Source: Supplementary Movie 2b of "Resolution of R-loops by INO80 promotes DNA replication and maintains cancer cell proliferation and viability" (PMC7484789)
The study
R-loops are RNA:DNA hybrid structures that form during transcription and can get in the way of DNA replication. The authors study how the INO80 complex relates to R-loops in human cancer cells, using DNA fibre labelling, immunostaining, genomics and live imaging.

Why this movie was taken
It belongs to a live-cell tethering assay. Human U2OS cells carry an array of 256 LacO repeats at a genomic site. They were co-transfected with LacI-eGFP-INO80E, which places the INO80E subunit on the array, and RBD-DsRed, the hybrid-binding domain of RNase H1 fused to DsRed, used to monitor R-loops. A companion control uses LacI-eGFP without INO80E. This file shows the RBD-DsRed channel alone (red); the eGFP marking the array is not shown, so the array cannot be identified directly here. Z stacks were taken every 6 min, starting 24 h after transfection. The file has 46 frames in one small panel; no clock or scale bar is visible in the frames seen, and which part of the 25 h recording it covers is not stated.

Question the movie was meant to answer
How does the RBD-DsRed signal, in its location and intensity, behave over time in a cell with INO80E tethered to the LacO array?

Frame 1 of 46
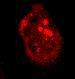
This U2OS cell is reporting where the hybrid-binding domain of RNase H1 collects. R-loops form when a nascent transcript re-anneals to its template behind RNA polymerase, displacing the other DNA strand; cells normally limit them with RNase H enzymes, helicases and RNA-processing factors. RBD-DsRed should bind hybrids without cutting them, so local enrichment suggests hybrids, though overexpressed probe could itself shield them. Here LacI-eGFP-INO80E holds an INO80 subunit, and probably more of the remodelling complex, on the LacO repeats. The experiment asks whether hybrid signal then persists, grows or declines there.

At the start the probe collects in three strong nuclear accumulations, two compact and one elongated, and more weakly in a small focus toward the far end. In the two-channel version of this recording, diffuse LacI-eGFP-INO80E fills an interior, evidently the nucleus, that includes these sites (the outer compact one near its border), while the edge enrichment lies mostly outside it. The same channel puts the array away from all of them, near the side margin, where the probe is no stronger than in the grainy nucleoplasm. The strong sites are therefore not the array. They could be nucleoli, where a related sensor binds strongly in U2OS cells (PMC10639055), or aggregates, since DsRed is a tetramer. What matters next is whether probe gathers at the array.

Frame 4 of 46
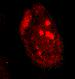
The probe keeps the same three strong accumulations for about 18 min, if these frames are successive 6-min time points, so whatever holds it there is stable or continually replenished. A standing hybrid population, nucleolar retention or aggregated DsRed would all fit; for comparison, a related sensor at nucleolar foci recovers half its signal about 25 s after bleaching (PMC10639055), so bound probe would have to be renewed many times. None clearly gains or loses signal beyond frame-to-frame flicker. The elongated and nearer compact accumulations drift together while their gap to the third widens gradually, probably because the cell lengthens and carries them along. At the tethered array only a faint point shows, in the last step, too brief to call recruitment.

The edge enrichment behaves differently: it narrows, then by the last step becomes a broad strip with a probe-poor gap beside it. Such quick reshaping suits a moving peripheral fold or cytoplasmic lobe, or a change in optical section, better than chromatin gaining R-loops.

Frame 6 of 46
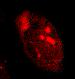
The cell is changing shape while its probe-rich sites hold together. All three strong accumulations keep their signal within flicker over these two steps, about 12 min if the frames are successive. The end of the cell nearest them pulls in, and the outlying compact accumulation moves back toward the other two, which keep their spacing. That reverses the widening I described earlier, so it was a reversible deformation rather than steady lengthening; the sites are probably carried by their surroundings. The faint point at the tethered array is gone again, leaving probe there no stronger than in the nucleoplasm around it.

The edge strip first broadens, then gathers into a shorter, thicker and stronger lobe beside a probe-poor notch. Its pool probably shifts or thickens as the periphery retracts, since new hybrids would not need the outline to change with them. Diffuse LacI-eGFP-INO80E, which fills the nucleus in the two-channel version, is nearly absent from the lobe, so the lobe is probably cytoplasm. Its gain therefore says little about R-loops at the array.

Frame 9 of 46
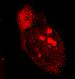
The cell is pushing its edge lobe outward while the probe-rich sites stay put. Over about 18 min, if the frames are successive, the lobe first keeps a strong core at its base, then advances away from the body and widens. By the end its probe is spread more evenly around a small probe-poor pocket. Spreading of an existing pool into a growing protrusion, probably cytoplasmic, explains this better than new hybrids; the pocket could be a vacuole or a fold. This reverses the earlier gathering, so that gain was transient. Between the lobe and the outlying accumulation the body grows dimmer, probably because it thins or retracts there.

All three strong accumulations persist with little relative movement, and none shows a sustained gain or loss. The elongated one now looks like two abutting parts, which could be neighbouring foci or one irregular body, such as a nucleolus. No selective hybrid clearance is visible yet.

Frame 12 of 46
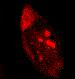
The cell is narrowing and stretching toward the end opposite the lobe, and the probe-rich sites ride along. Over about 18 min, if the frames are successive, all three strong accumulations shift together that way with their spacing nearly kept, as expected if they share one compartment, the nucleus. None shows sustained loss. The nearer compact one looks weaker only in the last step, which is too brief to call hybrid loss. The elongated one ends as a single rod, so its two-part look was probably orientation or focus rather than separate foci.

The lobe changes from rounded to wedge-shaped, and its probe-poor pocket fills in, which favours a fold or a shift in focal section over the stable vacuole I suggested. Farther along the body, the small focus present from the start stands out more in the last two steps, chiefly because probe-poor gaps open between it and a marginal strip; its own signal is little changed from the start, so no new recruitment is needed. The tethered array stays without a clear accumulation.

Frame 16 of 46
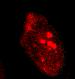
The cell is shortening and rounding again, and its diffuse probe pool is evening out while the probe-rich sites hold. Over about 24 min, if the frames are successive, the lobe first thins, then pulls back most sharply in the last step. It ends dimmer, with a faint rounded shoulder filling in beside it, as the body's pool becomes more even and its tapered far end blunts. Signal falling in the lobe while rising elsewhere fits cytoplasm or cell thickness redistributing better than hybrids being lost there, though refocusing could contribute.

At the tethered array the probe now gathers into a weak point, clearest in the last two steps at roughly twice its immediate surroundings. Hybrids forming on the repeats would do this, but it is far weaker than the strong nuclear sites and could partly be focus. It is not the clearance one might expect if INO80E strips hybrids from the array.

The probe-poor gap along the margin is longest midway, then breaks into small pockets, so it is a transient boundary. The small focus outlasts it and is probably a discrete structure. All three strong accumulations persist, and the compact one that had dimmed is again comparable to its neighbours.

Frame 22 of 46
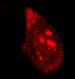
The cell pushes its lobe out again while probe gathers and then disperses at the opposite end. Over about 36 min, if the frames are successive, the lobe becomes a narrow point and ends as a stronger wedge, reversing the retraction I described. At the far end, a crescent forms within two steps, stays prominent for another two, then weakens. Such transient, edge-following enrichment fits shifting cytoplasm or cell thickness better than R-loops at fixed chromatin. The rim there lacks the diffuse LacI-eGFP-INO80E that fills the interior holding the foci, so the interior is probably the nucleus.

The elongated and outer compact accumulations hold. The deeper compact one weakens unevenly relative to them and is faintest and most diffuse in the last step. The tethered array's weak probe point, distinct one step earlier, fades then too, and so does the array's own eGFP spot in the two-channel version. A shared loss across both labels points to focus more than to hybrid loss. Before that the array's point came and went without a lasting trend. The small focus persists, with a fainter neighbour intermittently visible beside it.

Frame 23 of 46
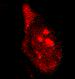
The probe-rich sites again look stable. The deeper compact accumulation, faint and diffuse one step ago, is compact and strong again, and the eGFP spot of the tethered array sharpens in the same step, so the weakening was probably focus rather than hybrid loss. All three accumulations shift slightly together with their spacing nearly kept, still as expected for sites in one nucleus.

A weak probe point returns beside the probe-poor marginal gap. In the two-channel version it coincides with the tethered array, so some probe is held on the repeats even with INO80E there. It is far weaker than the strong sites, and it could reflect few hybrids, brief ones, or a little non-specific binding.

Around them the cell keeps extending its lobe, which lengthens within this single step, about 6 min if the frames are successive. The area between the lobe and the outer accumulation dims, leaving a thin marginal strip linking the lobe to the side shoulder. Cytoplasm drawn into the protrusion as the neighbouring region thins would explain this without any change in R-loops.

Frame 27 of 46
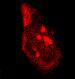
The cell is sorting its diffuse probe toward the edges while the probe-rich sites hold. Over about 24 min, if the frames are successive, the interior beside the far end darkens and a crescent returns along that rim, then narrows in the last step as the end draws in slightly. Cytoplasm shifting around a probe-poorer nucleus would explain this without new R-loops. The side margin straightens, then angles outward again, and the lobe remains extended.

The probe at the tethered array flickers: a clear point midway, then none distinct by the last step although the array's eGFP spot stays strong in the two-channel version. Probe binding there is therefore weak and intermittent, or near the detection limit, and eGFP leaking into this channel cannot explain it, since that would stay constant.

All three strong accumulations persist and drift slightly together toward the lobe. The deeper compact one softens midway, with a faint bridge to the elongated one, then separates as a round, strong focus, so neither fusion nor hybrid loss is supported. The elongated one ends irregular, which may be rotation or focus. The small focus moves with them and looks stronger last, though it has fluctuated.

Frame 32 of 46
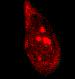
The cell is filling out along the side beside the elongated accumulation while its strongest probe-rich sites stay stable. Over about 30 min, if the frames are successive, a thin margin appears there from about the second step, then extends past that accumulation with a probe-poor gap between them. The accumulation therefore lies inside the cell body, and the margin is probably cytoplasm spreading around the nucleus. The far-end crescent disperses early as the interior evens out, and the lobe becomes a narrower point, again suggesting redistribution rather than new R-loops.

At the tethered array the weak probe point returns, peaks midway and fades into the surrounding nucleoplasm within a step, so its reappearance is transient and no lasting gain or loss follows. All three strong accumulations persist without sustained loss. The elongated one settles into a compact oval, so its irregular outline was transient. The small focus thins, nearly fades midway and returns weaker and rounder; its faint neighbour is no longer distinct. Hybrid turnover or movement through focus could explain this. Its distance from the strong sites grows slightly, which a deforming nucleus would allow.

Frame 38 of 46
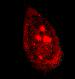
The cell is drawing its lobe back while its probe-rich sites hold. Over about 36 min, if the frames are successive, the strong narrow point shortens and dims from the first steps, ending as a faint, blunt cap. In the last three steps probe gathers along the adjoining side margin, and the far-end rim thickens into a band that bulges outward at the end. Retracting cytoplasm and renewed spreading elsewhere would explain this exchange better than hybrid loss in one place and formation in another. Probe-poor gaps increasingly set these margins off from the nuclear interior, though vesicles could also make such gaps.

The weak point at the tethered array is faint and inconstant early, then clearer in the last two steps as the nucleoplasm also brightens, so the array is not being cleared of probe. All three strong accumulations persist, with only brief shape changes. The small focus fades again midway, then recovers, favouring focus shifts or reversible probe binding over lasting loss. Its distance from the deeper compact accumulation stays nearly constant, so the earlier slight separation was not progressive, as expected if both lie in one nucleus.

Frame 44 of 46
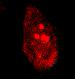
The cell is pulling in its far-end bulge and gathering probe along that rim, while its strong probe-rich sites hold. Over about 36 min, if the frames are successive, the bulge flattens in the first step and its band evens out by the middle. A broader crescent then builds over the last two steps, around a probe-poor zone that opened midway. The side margin pushes out a small corner, and a notch finally separates it from the far end. The lobe stays faint. Shifting cytoplasm and changing thickness explain this better than R-loops forming at the rim.

The tethered array keeps its weak probe point more steadily here than before, clearest midway and again at the end, against a brighter nucleoplasm. Probe on the repeats is thus low but not declining. All three strong accumulations persist with their spacing nearly kept. The elongated one briefly looks two-part, then compacts again, as a rotating irregular body such as a nucleolus could. The small focus stretches into a streak, rounds up, then blurs into a streak again, so it is less clearly a discrete hybrid site than I suggested; focus shifts are an alternative.

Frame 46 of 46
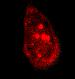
The cell smooths into a teardrop while its strong probe-rich sites hold to the end. Over about 12 min, if the frames are successive, the notch beside the far end closes in the first step and the margins join into a nearly continuous rim. The crescent loses strength and spreads along it, again fitting cytoplasm shifting around the nucleus.

The small focus, broad and blurred midway, ends compact and stronger at nearly the same distance from the deeper compact accumulation. That reverses my recent doubt: a discrete structure moving through focus is likelier, though one frame cannot exclude renewed probe binding. The elongated accumulation looks two-part again, and the deeper compact one softens slightly, both within earlier fluctuation. The tethered array still carries a weak point.

Across the movie, no strong site shows sustained loss of RBD-DsRed; long-lived hybrids, nucleolar retention or aggregated probe could each explain this. At the array, the two-channel version shows only weak, intermittent probe, without progressive loss. In the LacI-eGFP control cell the array stands about 2.8-fold above its surroundings, against about 1.4-fold here. That fits INO80E limiting hybrids on the repeats, but one cell per condition cannot establish it.

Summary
R-loops form when a nascent transcript re-anneals to its template DNA, and RBD-DsRed should gather where hybrids are abundant. If frames are successive 6-min time points, this cell was followed for about 4.5 h. Three strong nuclear RBD-DsRed accumulations, present at the start, persisted to the end. None of them is the LacO array: the two-channel version of the recording places the array apart from them, near the side of the nucleus. There the probe formed only a weak point that came and went. It was clearest at about 1.5 h, 2 h to 2 h 24 min, 2 h 54 min and after 3 h 36 min, while the array's eGFP stayed steady. The deeper compact accumulation softened at about 2 h 6 min, as did the array's eGFP, and both recovered one frame later, so that was probably focus.

The diffuse pool was more mobile. It filled a lobe by about 48 min, partly withdrew by about 1.5 h, re-entered a point that lengthened until about 3 h, then withdrew by about 3 h 40 min. Crescents formed and dispersed at the opposite rim. Lobe and rim lack nuclear eGFP, so this is probably cytoplasm moving around the nucleus rather than hybrids forming and resolving. The strong sites could be hybrids, nucleolar retention or DsRed aggregation. A related sensor labels nucleoli strongly and exchanges there within minutes (PMC10639055), so hybrids there would need continual rebinding.

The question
With its two-channel version, the movie gives a one-cell answer. RBD-DsRed at the INO80E-tethered array is low and intermittent: indistinct in frames 1, 9 and 27, weakly visible in frames 15–16, 23, 25, 30, 38, 42 and 46. Its median level is about 1.4 times the surroundings, against about 2.8 times in the LacI-eGFP control cell, where the array is a persistent focus. This fits INO80E keeping hybrids low on the repeats. The movie does not show clearance happening: the weak signal is there early and, if anything, rises slightly as the nucleoplasm brightens. Any clearance could have come before recording.

The strong sites elsewhere show no sustained loss (frames 1, 9, 32, 46), so they give no sign that INO80E tethering removes probe across the nucleus. One cell per condition, different probe expression and near-saturated display limit the comparison. More cells, calibrated intensities and RNase H1 treatment are needed.

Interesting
1. The foci lean one way while the cell stretches (frames 1–9), then back as it shortens (frames 9–46). Between frames 9 and 46 lines joining the four foci turn by about 4–22°, and the line from the outer compact focus to the array by about 36°. Because the turn is unequal, the nucleus is probably shearing and relaxing with the cell, not only rotating. I am fairly confident of the turn, less of the cause. A lamin marker would test it.

2. The probe at the array flickers while eGFP there does not, and the two do not vary together. Brief bursts of hybrid formation that INO80 or other factors remove would look like this; so would a signal near the detection limit. Confidence is low. Faster imaging, a nascent-transcript label, and a binding-dead RBD would separate these.

3. Much probe seems to lie in moving cytoplasm, although a related hybrid sensor was entirely nuclear in U2OS cells (PMC10639055). It could be unbound excess, or bound to cytoplasmic RNA or mitochondrial hybrids. Confidence is good for cytoplasm, low for binding. Mitochondrial markers, with the binding-dead probe, would test this.

